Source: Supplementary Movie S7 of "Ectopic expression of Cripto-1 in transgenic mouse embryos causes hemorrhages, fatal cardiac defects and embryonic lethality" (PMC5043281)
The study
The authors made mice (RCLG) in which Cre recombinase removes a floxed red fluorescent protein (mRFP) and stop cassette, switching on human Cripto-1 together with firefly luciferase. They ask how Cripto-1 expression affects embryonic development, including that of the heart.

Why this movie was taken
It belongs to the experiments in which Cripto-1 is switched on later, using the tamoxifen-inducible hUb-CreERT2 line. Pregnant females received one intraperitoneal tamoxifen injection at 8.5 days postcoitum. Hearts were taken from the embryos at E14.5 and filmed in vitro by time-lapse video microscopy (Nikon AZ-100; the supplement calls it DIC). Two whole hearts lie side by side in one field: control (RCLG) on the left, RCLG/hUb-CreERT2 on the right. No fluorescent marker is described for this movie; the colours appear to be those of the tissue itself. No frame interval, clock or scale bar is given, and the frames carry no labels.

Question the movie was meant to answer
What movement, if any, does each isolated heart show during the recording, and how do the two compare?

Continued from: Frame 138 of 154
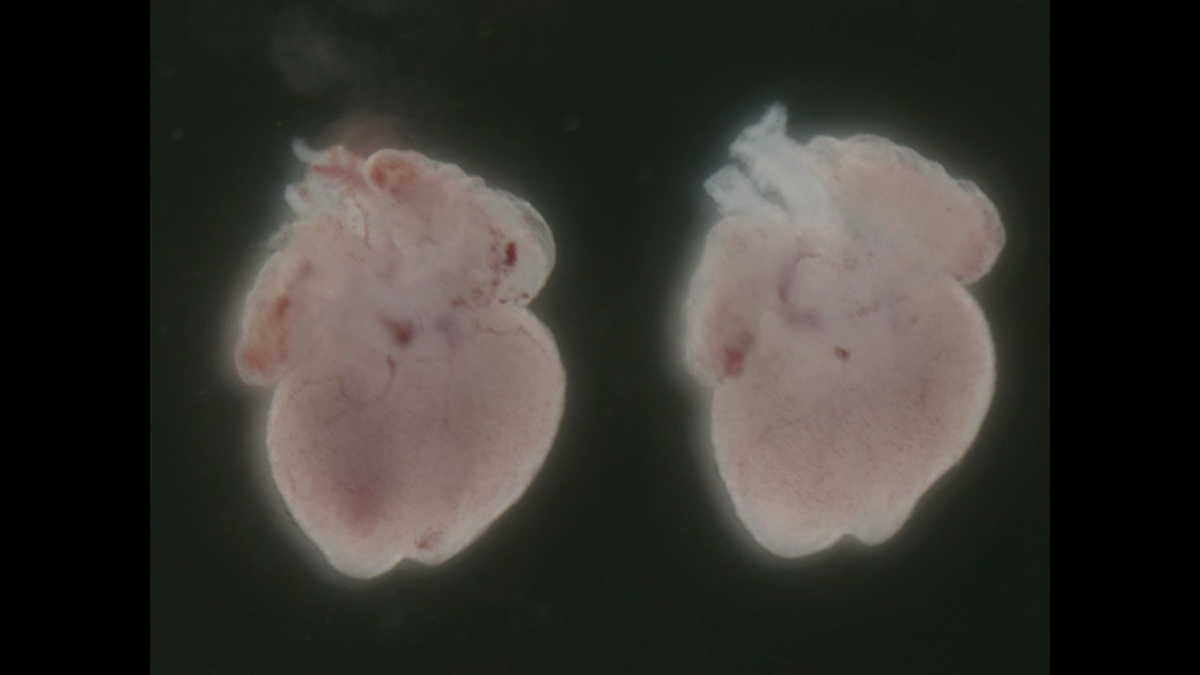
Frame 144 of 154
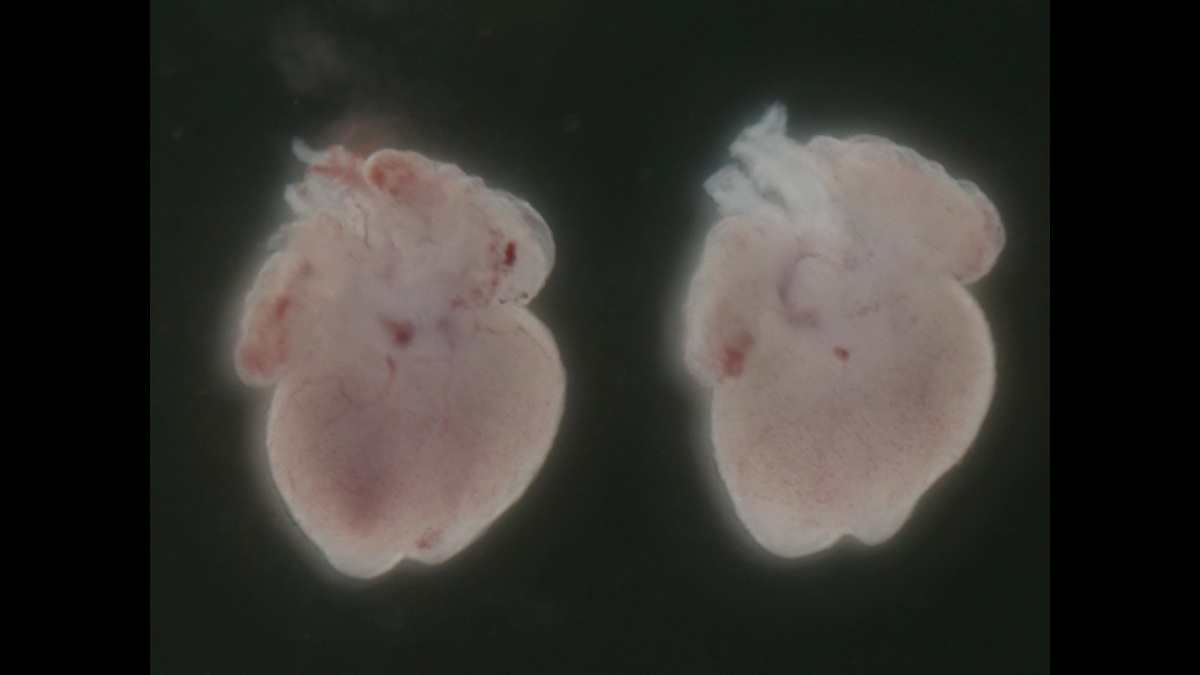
The control heart beats a fourteenth time, starting straight after the last note, then relaxes and returns to diastole. The surface vessels and appendage blood mark first blur together as the tissue is caught about a third of the way into its swing. The atrial base and central blood spot reach their fullest visible displacement in the next frame, where detail is clearer because the tissue is slowing. Most of the recoil takes one step, a small tail follows, and the myocytes hold the wall at its usual resting position.

If frames are evenly spaced, this delay was about 12 frames, like the one before the twelfth beat. The last few delays are on average a little longer than the run of 9 before them, so slight slowing is possible, but ordinary variability of the pacemaker, or of impulse exit from the node, would look the same. The contraction's pattern is unchanged, so the variability probably lies upstream of the ventricular muscle.

The Cripto-1 heart stays still and in focus throughout, with no local twitch.

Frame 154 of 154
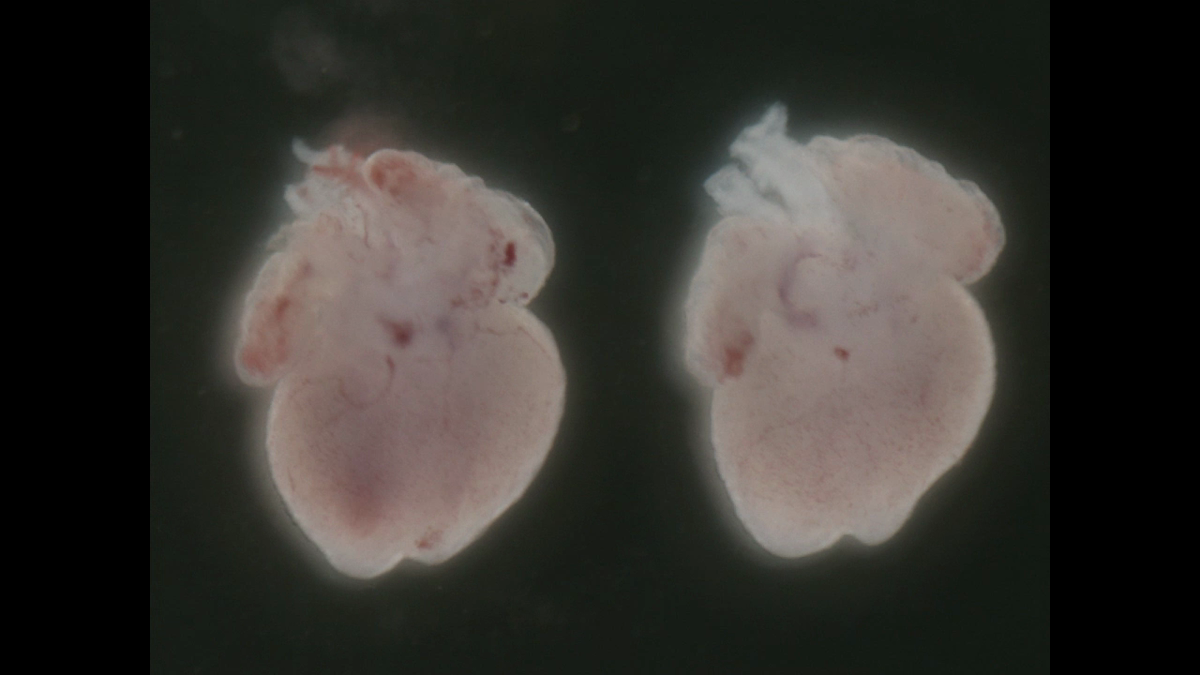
The control heart beats a fifteenth time and has almost fully relaxed as the recording ends. After diastolic rest, the atrial base and central blood spot swing toward the blood-filled appendage, while the apical blood spot moves the other way and surface vessels soften. Most of the swing is reversed over the next two frames, then a small tail. The rocking pattern and near-complete return match earlier beats. The atrial base still swings as far as before, but the ventricular apex now swings about a fifth less than in the early beats, and the fullest captured shortening has slipped from about 3.5 to 3%. Mild fading of ventricular shortening is possible; a small change in how the organ rests in its bath could also cause it.

If frames are evenly spaced, the delay of about 11 frames falls within the recent range, so modest irregularity in pacemaker firing or nodal exit fits.

The Cripto-1 heart shows no beat against fifteen in its neighbour, only a very slow drift. Its chambers formed, so the visible difference is functional: probably excitation or excitation–contraction coupling is lost, or the muscle cannot shorten. Electrical or calcium recording, pacing and more hearts would be needed to separate these from dissection injury, or to credit Cripto-1.

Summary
An isolated embryonic heart can beat without nerves: pacemaker cells depolarise spontaneously, gap junctions spread the impulse, and calcium release drives contraction. Throughout the movie the control did this as brief twitches separated by full rest. At each beat its atrial base swung one way and its apex the other, its ventricles turned about 4 degrees and shortened about 3% from base to apex, and nearly all recoil came within a few frames.

The control beat 15 times, near frames 5, 14, 23, 33, 44, 59, 69, 78, 87, 96, 106, 118, 128, 140 and 151. If frames are evenly spaced, most intervals were about 9–12 frames, with one of about 15 between frames 44 and 59. The resting position hardly shifted, which argues against accumulating contracture. The apex swung about a fifth less by the end, so mild fading is possible.

The Cripto-1 heart, chambered but paler, showed no contraction in any of the 154 frames, only a very slow drift. Real times are unknown.

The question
The control heart beats repeatedly as a whole organ, whereas the RCLG/hUb-CreERT2 heart shows no movement locked to its neighbour's beats and no local twitch of its own; any faster local motion is below about a tenth of the control's peak motion. The movie answers the comparison clearly for these two hearts. The best evidence is the control's displacement at frames 14, 33, 44 and 69 beside a still neighbour.

The cause is answered only partly. One silent heart cannot separate lost pacemaking, conduction or contractility from dissection injury, and Cripto-1 expression is not shown. Ejection is not measured either. The study's companion movies help: the constitutive RCLG/EIIa-Cre hearts at E14.5 and E15.5 also lie still beside beating controls, but the inducible heart at E13.5 beats regularly, about half as often as its control. Induction in this line therefore does not always abolish beating by E13.5.

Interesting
First, the control's intervals vary while its swing stays similar from one beat to the next. Variable pacemaker firing or impulse exit from the node, with reliable ventricular muscle, could explain this. The variation is fairly certain if frames are evenly spaced; its source is a guess. Faster, timed recording at 37 °C with voltage mapping of node and atria would test it.

Second, the ventricles shorten while the atrial landmarks keep their spacing to within about 1%. Whole-organ tilt should have foreshortened both, so real ventricular shortening is likely, but atrial contraction is never resolved. It may be weak, absent or hidden between frames. Confidence is moderate; faster imaging with surface strain tracking from two views would test it.

Third, the silent heart has formed chambers. Mouse embryos lacking the Ncx1 sodium–calcium exchanger never develop a heartbeat or blood flow, and their early vessels form abnormally (PMC5607254), so this E14.5 heart probably beat earlier and stopped later, perhaps at dissection. The beating E13.5 heart of the same line makes that more plausible. There is a precedent for late failure: in an Erbb2 mutant the atria lose conduction and a normal heart rate ceases abruptly before death near E12.5–13 (PMC4182046). The paleness could mean poor filling, anaemia or drainage. Confidence is moderate; serial ultrasound in utero, blood counts and pacing of fresh hearts would test it.

